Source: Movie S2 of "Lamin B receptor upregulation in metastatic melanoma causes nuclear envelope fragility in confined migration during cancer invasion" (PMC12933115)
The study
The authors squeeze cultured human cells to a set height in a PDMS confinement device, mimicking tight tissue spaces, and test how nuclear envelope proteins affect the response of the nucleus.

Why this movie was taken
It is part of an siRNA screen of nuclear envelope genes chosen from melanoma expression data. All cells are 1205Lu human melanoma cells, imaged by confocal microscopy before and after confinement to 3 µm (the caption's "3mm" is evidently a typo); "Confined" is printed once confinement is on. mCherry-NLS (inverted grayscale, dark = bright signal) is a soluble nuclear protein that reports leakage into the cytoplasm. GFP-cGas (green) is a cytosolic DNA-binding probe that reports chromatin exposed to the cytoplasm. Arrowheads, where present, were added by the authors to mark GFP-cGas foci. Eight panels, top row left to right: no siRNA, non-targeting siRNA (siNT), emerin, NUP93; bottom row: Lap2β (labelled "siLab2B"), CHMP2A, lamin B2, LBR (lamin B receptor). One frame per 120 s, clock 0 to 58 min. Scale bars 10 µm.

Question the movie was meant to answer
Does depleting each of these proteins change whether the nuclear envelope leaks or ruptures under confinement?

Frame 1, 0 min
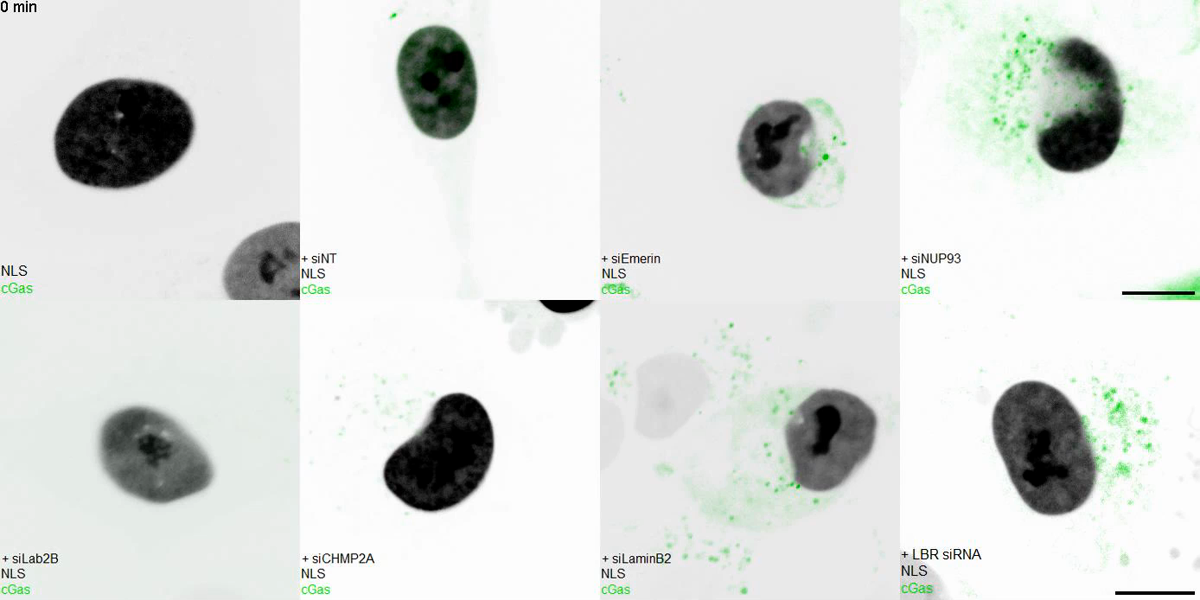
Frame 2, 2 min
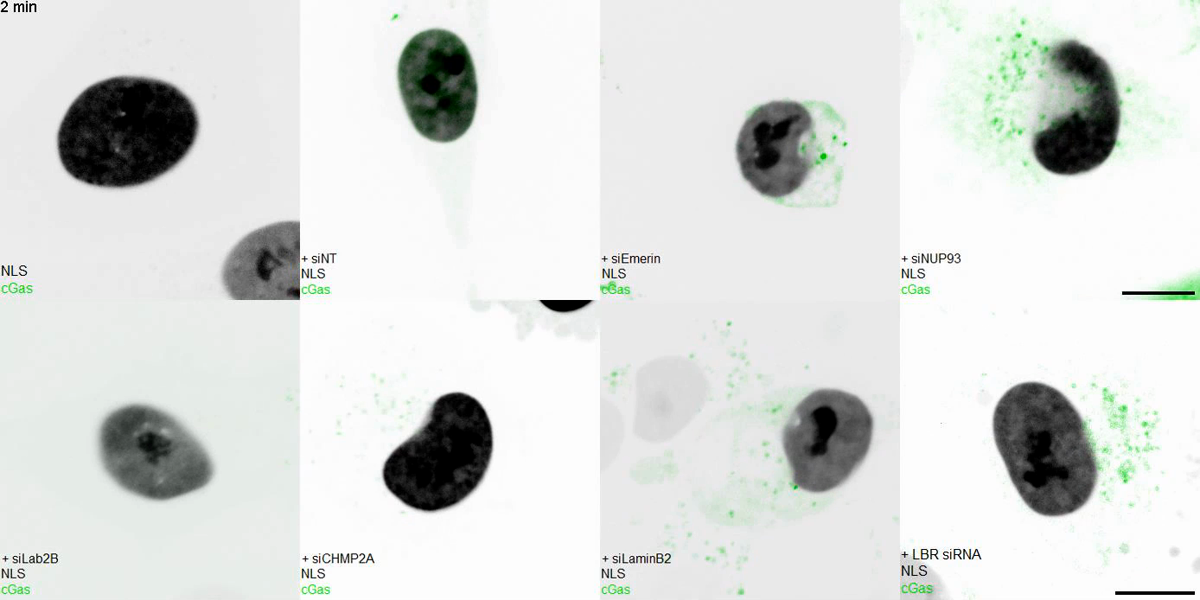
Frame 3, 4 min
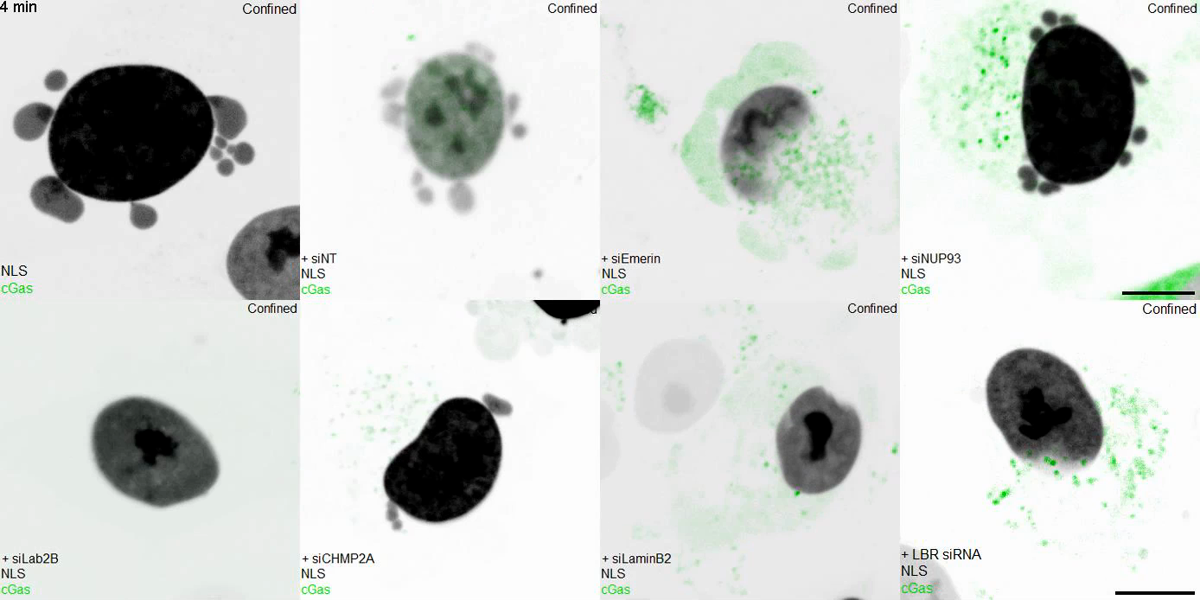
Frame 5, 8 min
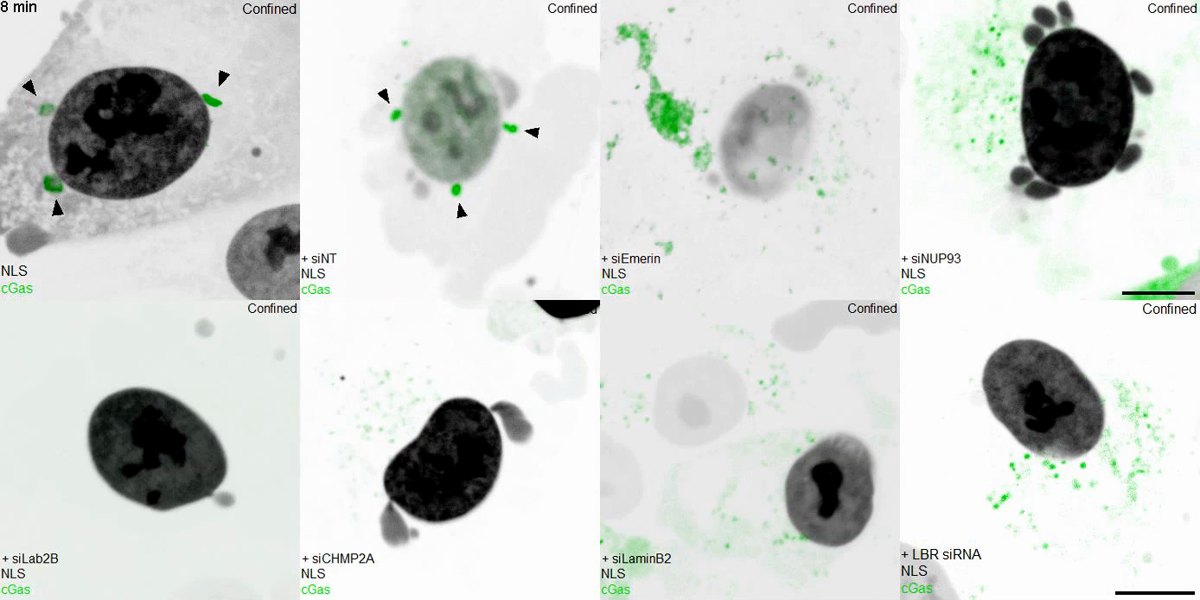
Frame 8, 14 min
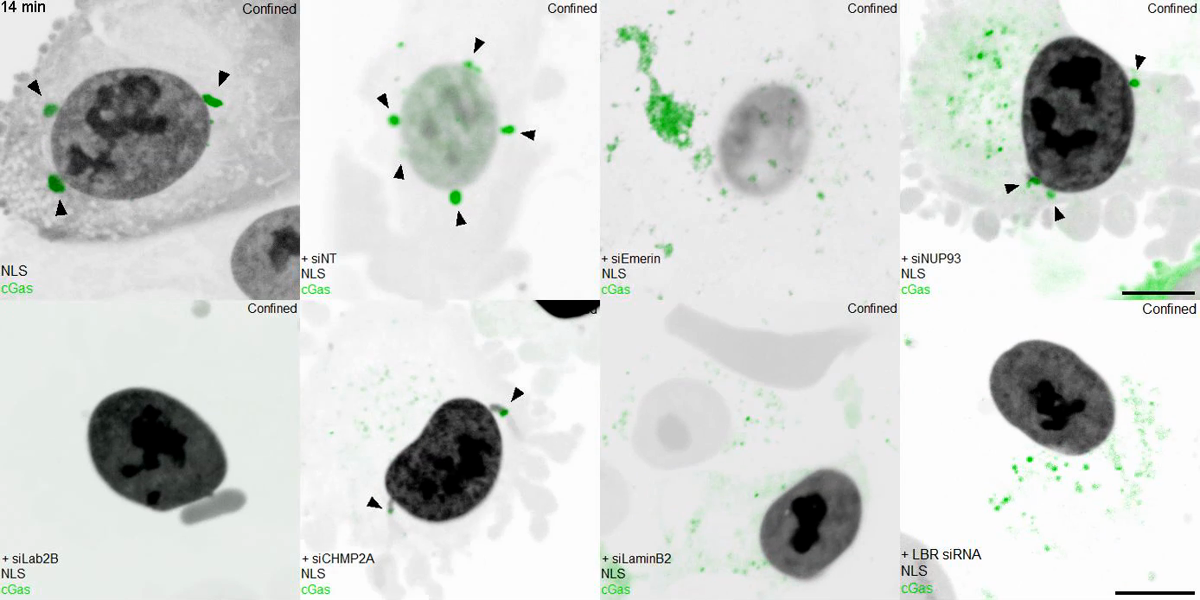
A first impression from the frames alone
Control blebs seem to lack the nucleus's own cGAS until they collapse, then become the brightest cGAS sites. Seen: this nucleus already holds diffuse cGAS, yet its fresh blebs at 4 min carry mCherry-NLS with little or no cGAS. By 6-10 min compact foci brighter than the nuclear cGAS stand where blebs collapsed. Inference: internal cGAS, probably chromatin-bound, acts as an accidental chromatin label. It suggests the first blebs hold nucleoplasm and little chromatin, with DNA moving in or becoming accessible only at rupture. The body of the nucleus never becomes as bright, so local chromatin state, removal of a competitor or a fresh cytosolic cGAS supply may matter more than simple access to DNA.

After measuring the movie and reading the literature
Unburst nuclear blebs lack the nucleus's own cGAS
In one squeezed melanoma cell, bubbles pushed out of the nucleus held a soluble nuclear protein but no visible trace of the DNA-binding protein cGAS already inside that nucleus, and bright cGAS spots appeared only where bubbles had burst, which fits a known rule but was not tested for cause.

What is missing comes first: the movie has no DNA label, no bleaching of either cGAS pool and no raw channels, so cause cannot be tested. The key comparison rests on one nucleus.

Cells squeezed to 3 µm push blebs out of the nucleus. In the control-siRNA panel the nucleus already contains cGAS, so one can ask whether it enters the blebs. In 4 of 4 bleb objects it is not visible: they carry about half the nuclear level of mCherry-NLS, but green excess is zero, where an equal ratio predicts 10-13 units. Painted-in green of 10 units survived ordinary video encoding in all four; 5 units often did not, and harsh compression hid even 12. An equal ratio is unlikely; half that, as DNA dilution could give, might be hidden. Bleed-through is excluded.

Bright foci replaced blebs at 4 of 5 sites; the fifth left a faint mark. The bottom and left foci kept gaining signal, whereas the right one soon declined. At the bottom site the focus exceeds what its bleb could have hidden. While foci formed, mean nuclear green stayed level and NLS halved, as expected of bound cGAS; later nuclear green fell too. An early correlation of green with NLS (r about 0.5) is not what a pure chromatin stain should show, and the cytosolic signal is too faint to demonstrate supply.

Elsewhere, sm01 repeats the order (6 of 6 blebs green-free, then 4-5 foci), as does one bleb in sm06. Those nuclei lack visible cGAS, so no movie of five repeats the exclusion; sm07 gave no support.

The reader's interpretation is partly right. Little chromatin in fresh blebs fits published DNA dilution. DNA entering only at rupture conflicts with the source paper, which reports DNA in control blebs before they burst. A fresh cytosolic supply is what Kono et al. found: cytoplasmic cGAS fills ruptures, nuclear cGAS is immobile. Nuclear tethering is established. Chromatin state and competitor loss are untested.

The source paper shows bleb-then-focus (Figs 1C, 4A) and a cGAS-rich protrusion with DNA similar to the body (Fig. S4B), and plots rupture and leakage fractions (Figs 3I, S3A). I found no measurement of cGAS in unburst blebs.

Verdict: a real observation in one cell, a new case of known two-pool behaviour, likely but not proven.

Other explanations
(A) Display floor plus compression hides real bleb cGAS. For: c of 5 or less often vanishes, display minimum unknown. Against: the equal-ratio level survives ordinary H.264 in 4 of 4 blebs. About 20% as the whole story; a DNA-proportional half-level signal could easily be hidden.
(B) DNA enters only at rupture (reader's strong reading). For: no green in blebs. Against: source text says control blebs grow with DNA before rupture, and Fig. 4B/Movie S4 shows DNA strands in an intact bleb, mainly near the neck. About 10%; 'little chromatin in fresh blebs' remains compatible.
(C) Foci are bleb cGAS concentrated by collapse. For: foci are about a tenth of bleb area. Against: a 961 px bleb could hide about 5,000-8,000 units, against 12,600 then 33,400 in its focus; this rests on the inferred detection limit. The first bottom value exceeds the limit only about 2-fold. Under 10%.
(D) Foci filled by nuclear cGAS. For: the nuclear pool is large enough (about 200,000 against 100,000) and its sum falls about 15% by 12 min and more later. Against: mean c does not fall while foci form; Kono's data. About 15%.
(E) Chromatin state or competitor removal sets brightness: untested here, may act together with two pools.
(F) mCherry bleed-through: excluded.

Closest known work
Nearest: PMC9617480 (Kono 2022; opened). Same: cytoplasmic, not nuclear, cGAS accumulates at ruptures; nuclear cGAS immobile by FRAP, close to the bleaching test the reader proposed. Differs: laser damage in mouse fibroblasts, no unburst-bleb ratio. Left as new: only the one-nucleus view of internal cGAS not visible in pressure-driven blebs before they burst.
PMC11883270 (opened): blebs have about half the DNA density; no cGAS.
PMC6927687 (opened): cGAS, including GFP-cGAS, is mainly nuclear and tethered; no blebs in passages read.
PMC12669966 (opened): cGAS as an imperfect marker of ruptured blebs.
PMC9894866 (opened): rupture of micronuclei is permissive, not sufficient, for cGAS.
PMC12583611 (not opened): chromatin leakage in confined rupture.

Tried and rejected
Nucleolar exclusion of green as a sign of chromatin binding: came out against, green/rest ratio over NLS-rich regions 1.25-1.3 at 4-6 min, about 1.0 later, and green correlates with NLS at r 0.5 early; chroma is blocky, so binding rests on retention, not pattern. Cytosolic supply budget: 28,000-41,000 units, contaminated by puncta and edges, does not fall as foci grow; no support for cytosolic supply. sm07 replicate failed. First sm06 region misplaced, returned zero where a focus is visible; replaced by a check. In sm06 frame 2 the segmentation merged the bleb with other objects, so that bleb is judged by eye. Pre-confinement nucleus clipped about 21%, not used for ratios.

